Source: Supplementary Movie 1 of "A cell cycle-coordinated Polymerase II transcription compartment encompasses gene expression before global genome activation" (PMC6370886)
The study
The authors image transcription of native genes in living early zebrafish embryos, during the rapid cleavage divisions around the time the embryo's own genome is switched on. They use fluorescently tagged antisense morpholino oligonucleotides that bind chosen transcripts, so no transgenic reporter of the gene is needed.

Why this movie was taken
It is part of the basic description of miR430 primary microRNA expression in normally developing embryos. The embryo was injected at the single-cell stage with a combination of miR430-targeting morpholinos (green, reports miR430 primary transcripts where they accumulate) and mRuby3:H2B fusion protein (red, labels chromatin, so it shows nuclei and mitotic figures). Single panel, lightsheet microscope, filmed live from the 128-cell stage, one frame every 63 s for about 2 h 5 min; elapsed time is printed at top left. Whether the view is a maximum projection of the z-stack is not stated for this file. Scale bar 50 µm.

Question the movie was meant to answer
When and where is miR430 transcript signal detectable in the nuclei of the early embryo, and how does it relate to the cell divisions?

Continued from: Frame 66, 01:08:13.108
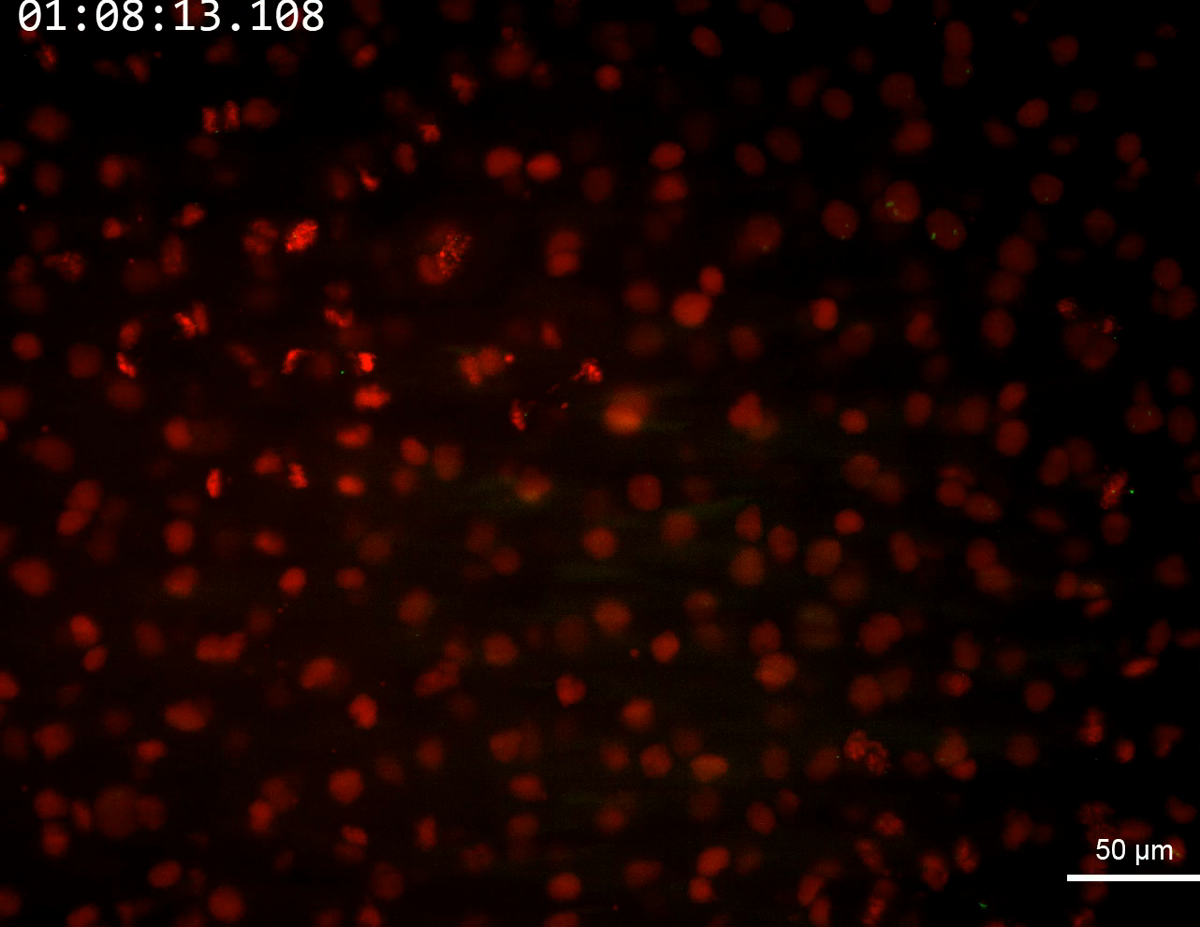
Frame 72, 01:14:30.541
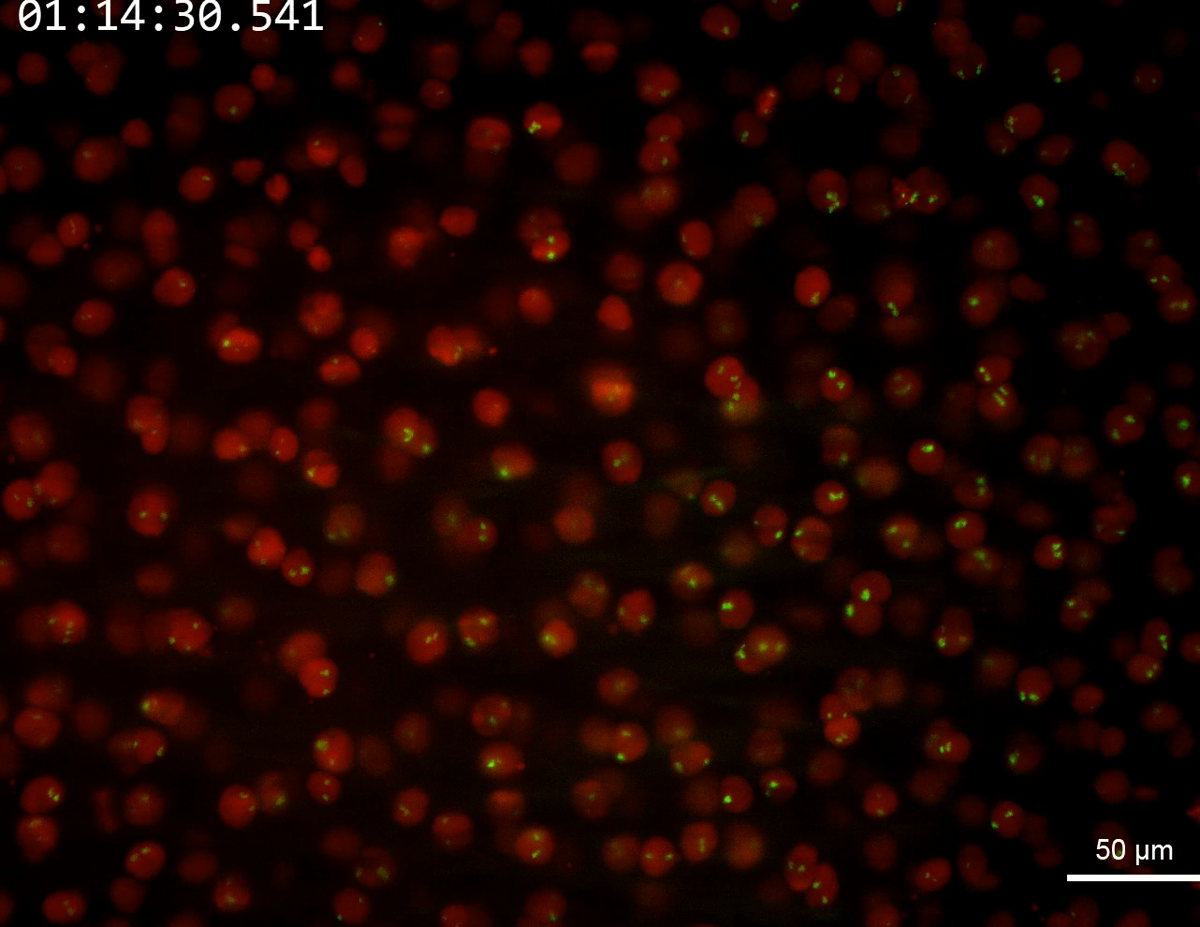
The blastomeres re-activate miR430 across nearly the whole field, following the same order as before. Foci become common in swollen leading nuclei by about 1:10 to 1:11, then spread and brighten in trailing ones by 1:13 to 1:14. Many nuclei again hold two foci, as expected for two homologues.

The late dividers support a timer that restarts in each cell. Chromosome sets separating around 1:08 to 1:10 have become smooth nuclei, but these still have faint or no foci beside brightly transcribing neighbours. One late rosette separated by 1:10 with a thin chromatin bridge, so at least that cell was delayed rather than permanently arrested. The transcript particle left between sister sets fades after about 1:09, through dispersal, decay or drift out of view.

Few cells are condensing yet, although foci were near their last peak about 19 minutes ago. Earlier peaks were roughly 17 to 18 minutes apart, so the cycle is probably lengthening further, giving more time for transcription.

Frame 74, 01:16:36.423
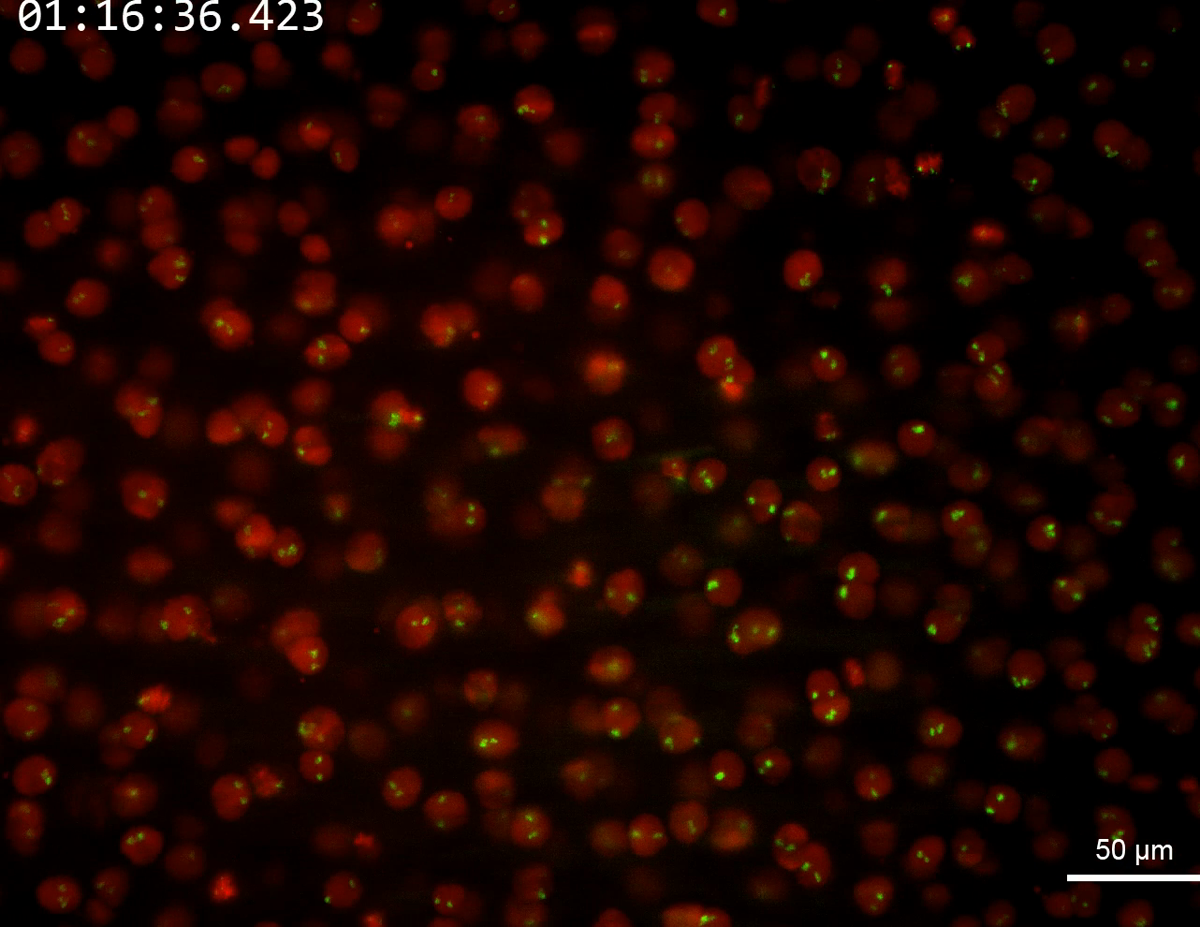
The blastomeres now hold miR430 on for longer, and they leave interphase individually. Most nuclei stay large and smooth with bright foci, several minutes after foci became common at 1:10 to 1:11; in the previous cycle, a quarter to a half of nuclei in the leading region were condensing five to six minutes after its foci appeared. Several nuclei that had faint or no foci, including some on the trailing side, have gained one or two, so activation is still spreading.

A scattered minority has condensed H2B into compact masses or plates, on both sides of the field and beside neighbours still transcribing, rather than as a clear front. This strengthens the case for a lengthening, desynchronising cycle. In other zebrafish embryos, mitotic waves are coherent in cycles 8 and 9 and break into chaotic local patterns in cycles 10 and 11 (PMC13680386), and added Chk1 activity lengthens the early cycles (PMC4351100). Chk1 may act here too, but nothing in the movie reports it.

Condensing cells repeat the shutdown: one small nucleus shrinks over two minutes while its focus dwindles, and others keep specks on partly condensed chromatin. Signal loss therefore seems to accompany condensation rather than precede it.

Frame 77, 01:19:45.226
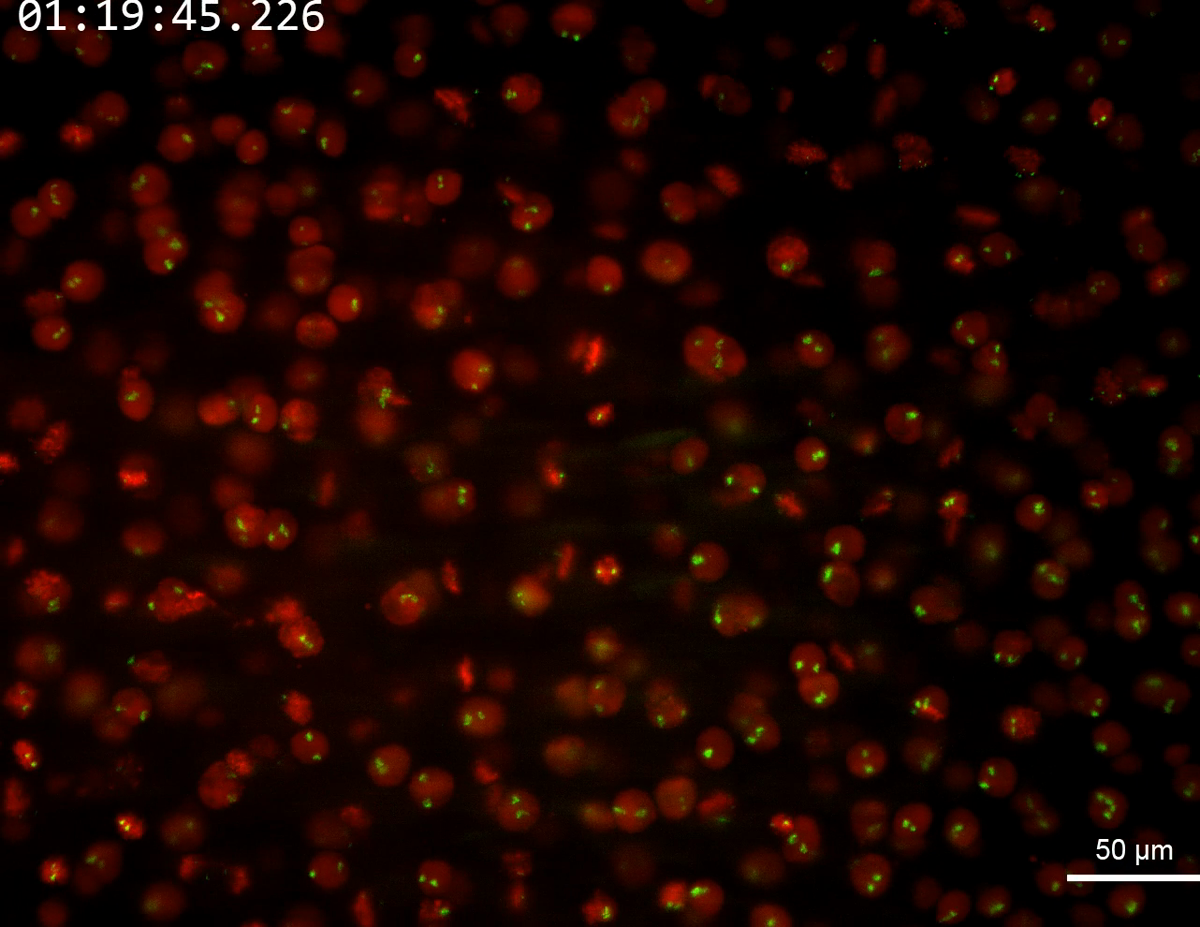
The blastomeres are leaving interphase one at a time, so active and silenced miR430 loci now sit side by side. Many more cells on both sides of the field hold plates or ragged, condensing chromatin, yet most nuclei remain smooth, with bright foci eight or nine minutes after these became common. This longer transcription window and lost synchrony fit cell-cycle slowing near the mid-blastula transition.

One cell shows the shutdown in about three minutes: its nucleus carries several foci at 1:16:36, only specks on compact chromatin a minute later, then specks beside an edge-on plate, and almost none by 1:19:45. Other compact chromatin masses still bear paired foci, so residual transcripts persist into early mitosis. Another cell has begun separating its sister chromosomes.

One nucleus loses two bright foci within a minute while its H2B still looks smooth. Unless the foci left the focal plane, this qualifies my last note: transcript loss can sometimes precede visible condensation, perhaps as rising Cdk1 activity first blocks polymerase.

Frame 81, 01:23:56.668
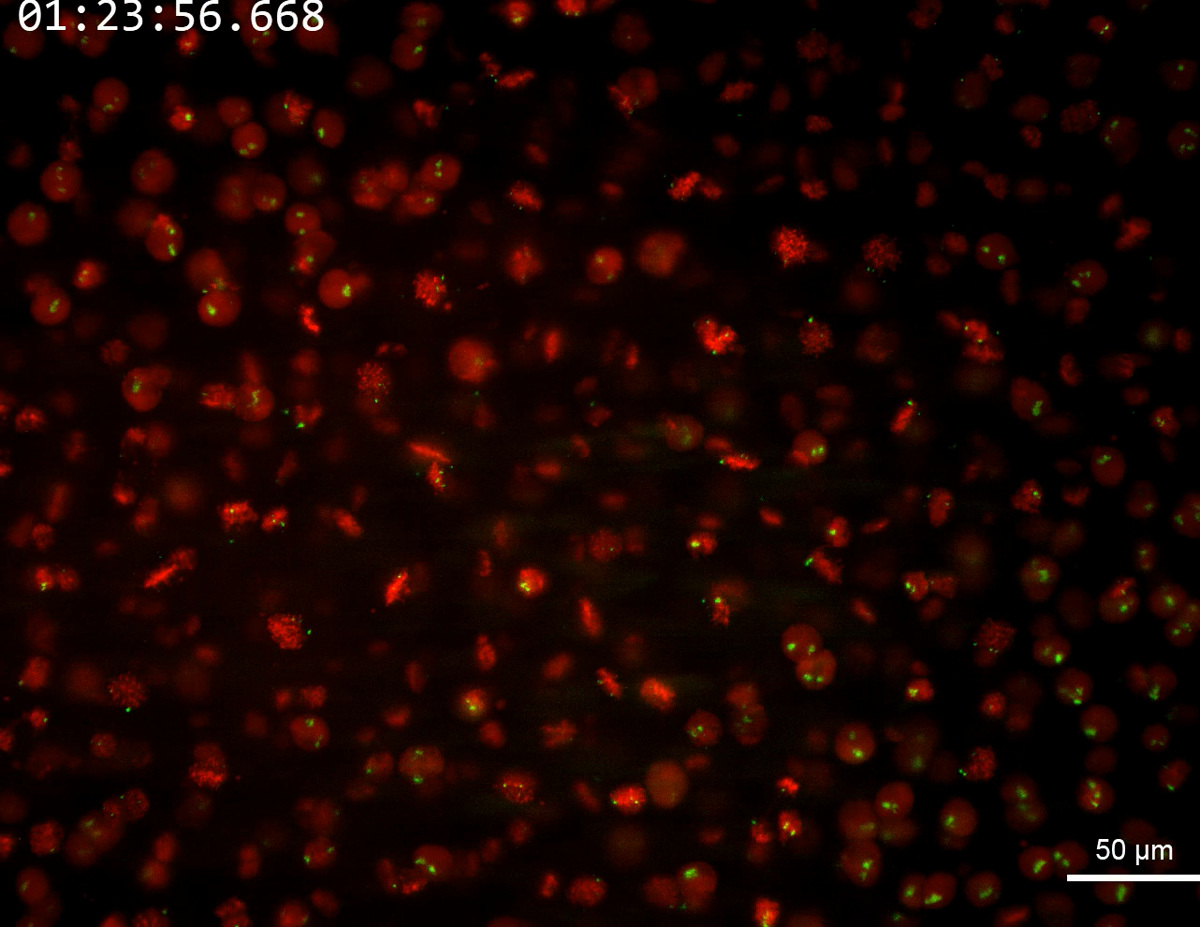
Most blastomeres now enter mitosis and shut miR430 down, but over several minutes rather than in step. Plates and rosettes fill the middle of the field, while smooth nuclei with foci persist in patches toward opposite edges, so neighbours still share some timing. Plates were last this common near 1:00, so this cycle took about 24 minutes. Earlier rounds were about 16, 17 and 19 minutes apart, so the cycle lengthens step by step rather than all at once.

Individual cells show the order. One nucleus with an elongated focus is smooth at 1:20:48, has compacted with foci still attached a minute later, and is an edge-on plate with only a trace by 1:23:56. Another compacts within the last minute, keeping bright foci. Elsewhere, particles sit beside plates and rosettes, supporting release of transcripts from mitotic chromatin.

Other cells lose signal first. The nucleus that lost two bright foci while still smooth at 1:19:45 has mottled chromatin a minute later and is compact by 1:21:51, so its transcripts went about one to two minutes before condensation was complete, and stalling is ruled out for that cell. A large, smooth nucleus likewise loses its foci over about three minutes but has not condensed yet.

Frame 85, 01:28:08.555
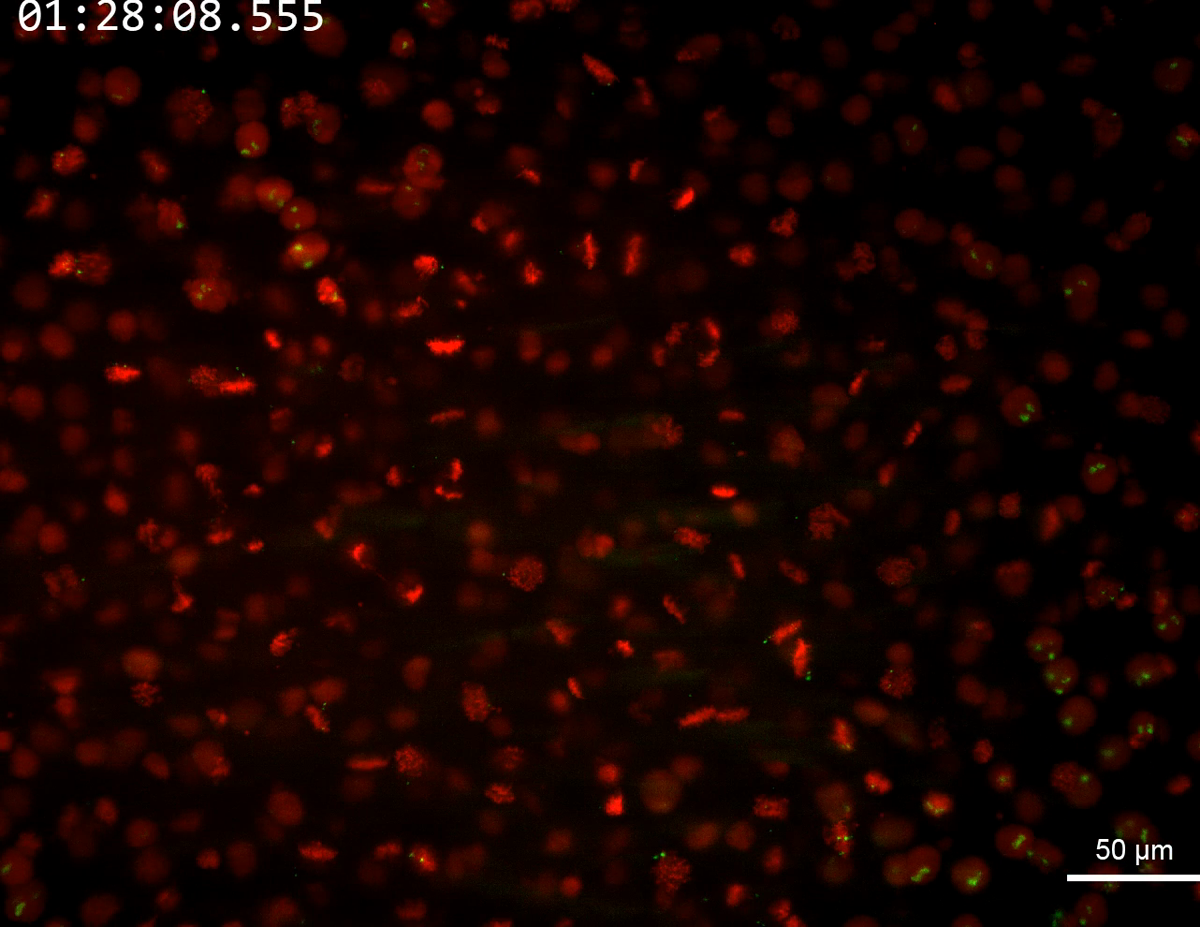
Most blastomeres complete mitosis and start the next interphase without miR430 signal, while late patches at opposite edges still transcribe. Plates and separating chromosome sets now lie among small, rounded nuclei without foci, as expected if each daughter must rebuild its nucleus before transcripts accumulate again. Shutdown remains abrupt within a cell: one large nucleus keeps bright foci on smooth chromatin at 1:27:05, then a minute later is compact with only a trace.

A large nucleus without bright foci at 1:23:56 condenses by 1:26:02 and forms a plate at 1:27:05, so a smooth, dark nucleus can simply be approaching mitosis. Another stays smooth and dark throughout and may be stalled.

Release of transcripts from chromatin varies. One cell keeps a focus on its condensed chromosomes until 1:26:02, then separates raggedly, with specks and trailing chromatin between the sets. Another leaves a thin chromatin bridge. These segregation faults probably reflect entangled or incompletely replicated DNA, or imaging stress.

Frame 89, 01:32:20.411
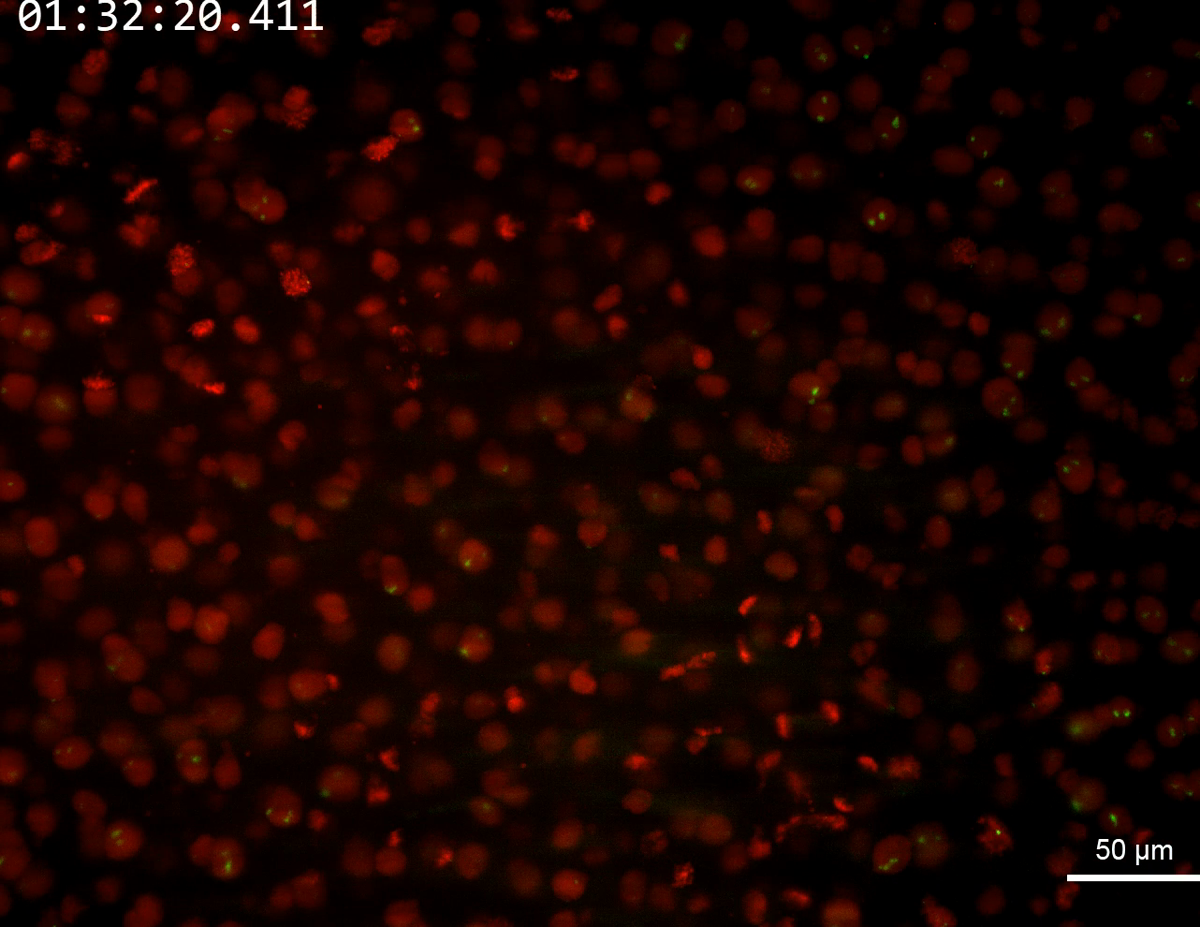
The blastomeres are switching miR430 back on for another interphase while the latest cells are still dividing, so the two phases now overlap. Most mid-field plates have given way to smooth, growing nuclei. Few of these had foci until about 1:30, but by 1:31 to 1:32 small foci, often paired, appear through the middle and one side of the field, where small, dark nuclei prevailed at 1:28. Onset is roughly 21 minutes after the previous one (1:10 to 1:11), which supports a lengthened cycle.

Late cells finish individually. One plate with transcript particles beside it at 1:28 to 1:29 has separated its sister sets a minute later, and these are compact, without clear foci, by 1:32. Another late nucleus, compact with foci at 1:28, becomes a rosette whose specks dwindle to a trace over four minutes, so transcript loss can be slower than I implied when I called shutdown abrupt. Ragged, trailing chromatin in a few late divisions again suggests faulty segregation.

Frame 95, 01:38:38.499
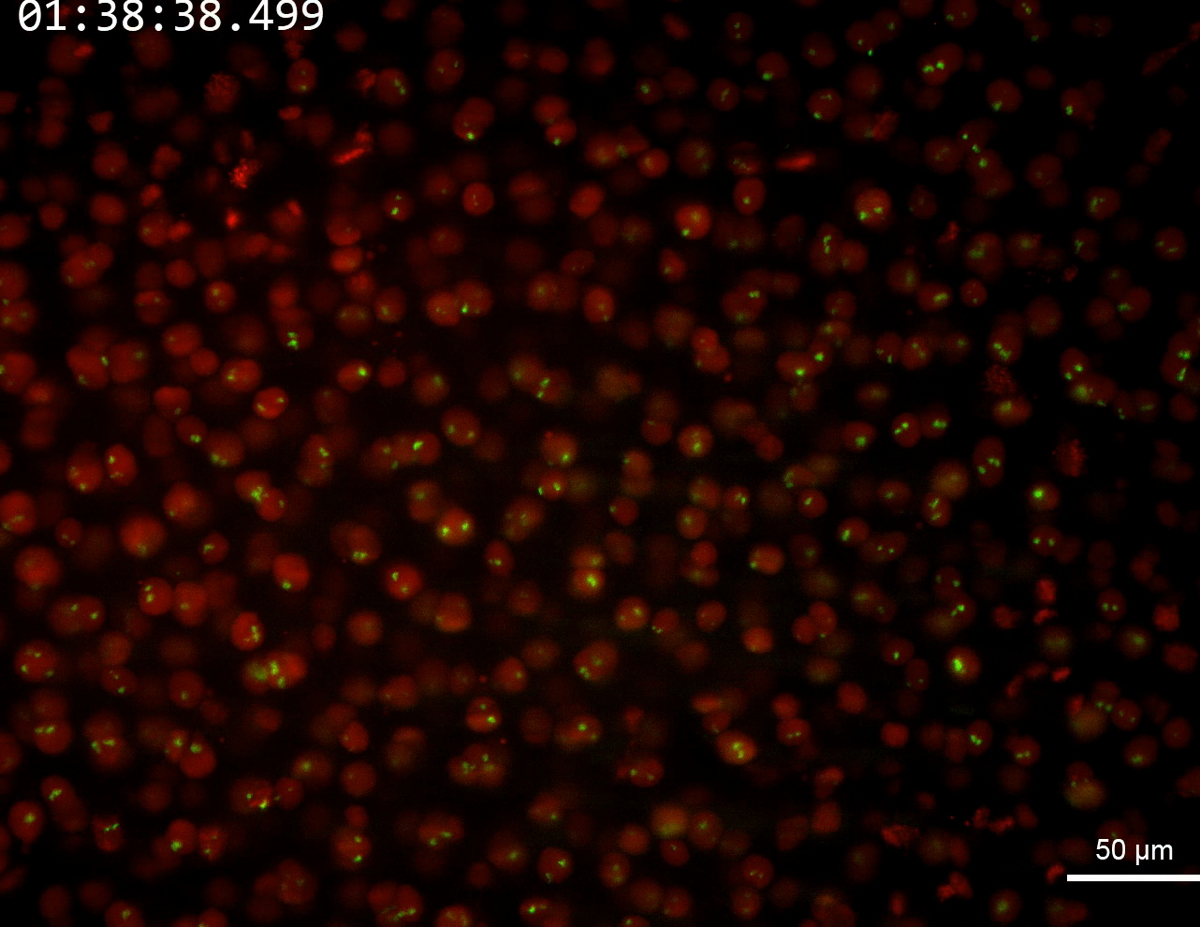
The blastomeres now transcribe miR430 across nearly the whole field, with foci building steadily in each nucleus. On the side that was mostly dark at 1:32, nuclei gain faint specks by about 1:34 to 1:35, and these become bright, often paired foci by 1:37 to 1:38. One nucleus grows from a small focus to two bright ones over about five minutes and keeps them while its H2B stays smooth. This gradual rise probably reflects more polymerases and transcripts gathering on both gene clusters, along with continued probe binding.

The latest dividers again lag: several separate their chromosomes around 1:33 to 1:34, and the small nuclei in that neighbourhood have few or no foci. A few plates and granular, condensed masses without clear foci remain scattered, so synchrony is still poor. Few transcribing nuclei are condensing about seven minutes after foci became common, whereas a clear minority was by six minutes last time. This hints at further interphase lengthening, though the next mitosis must confirm it.

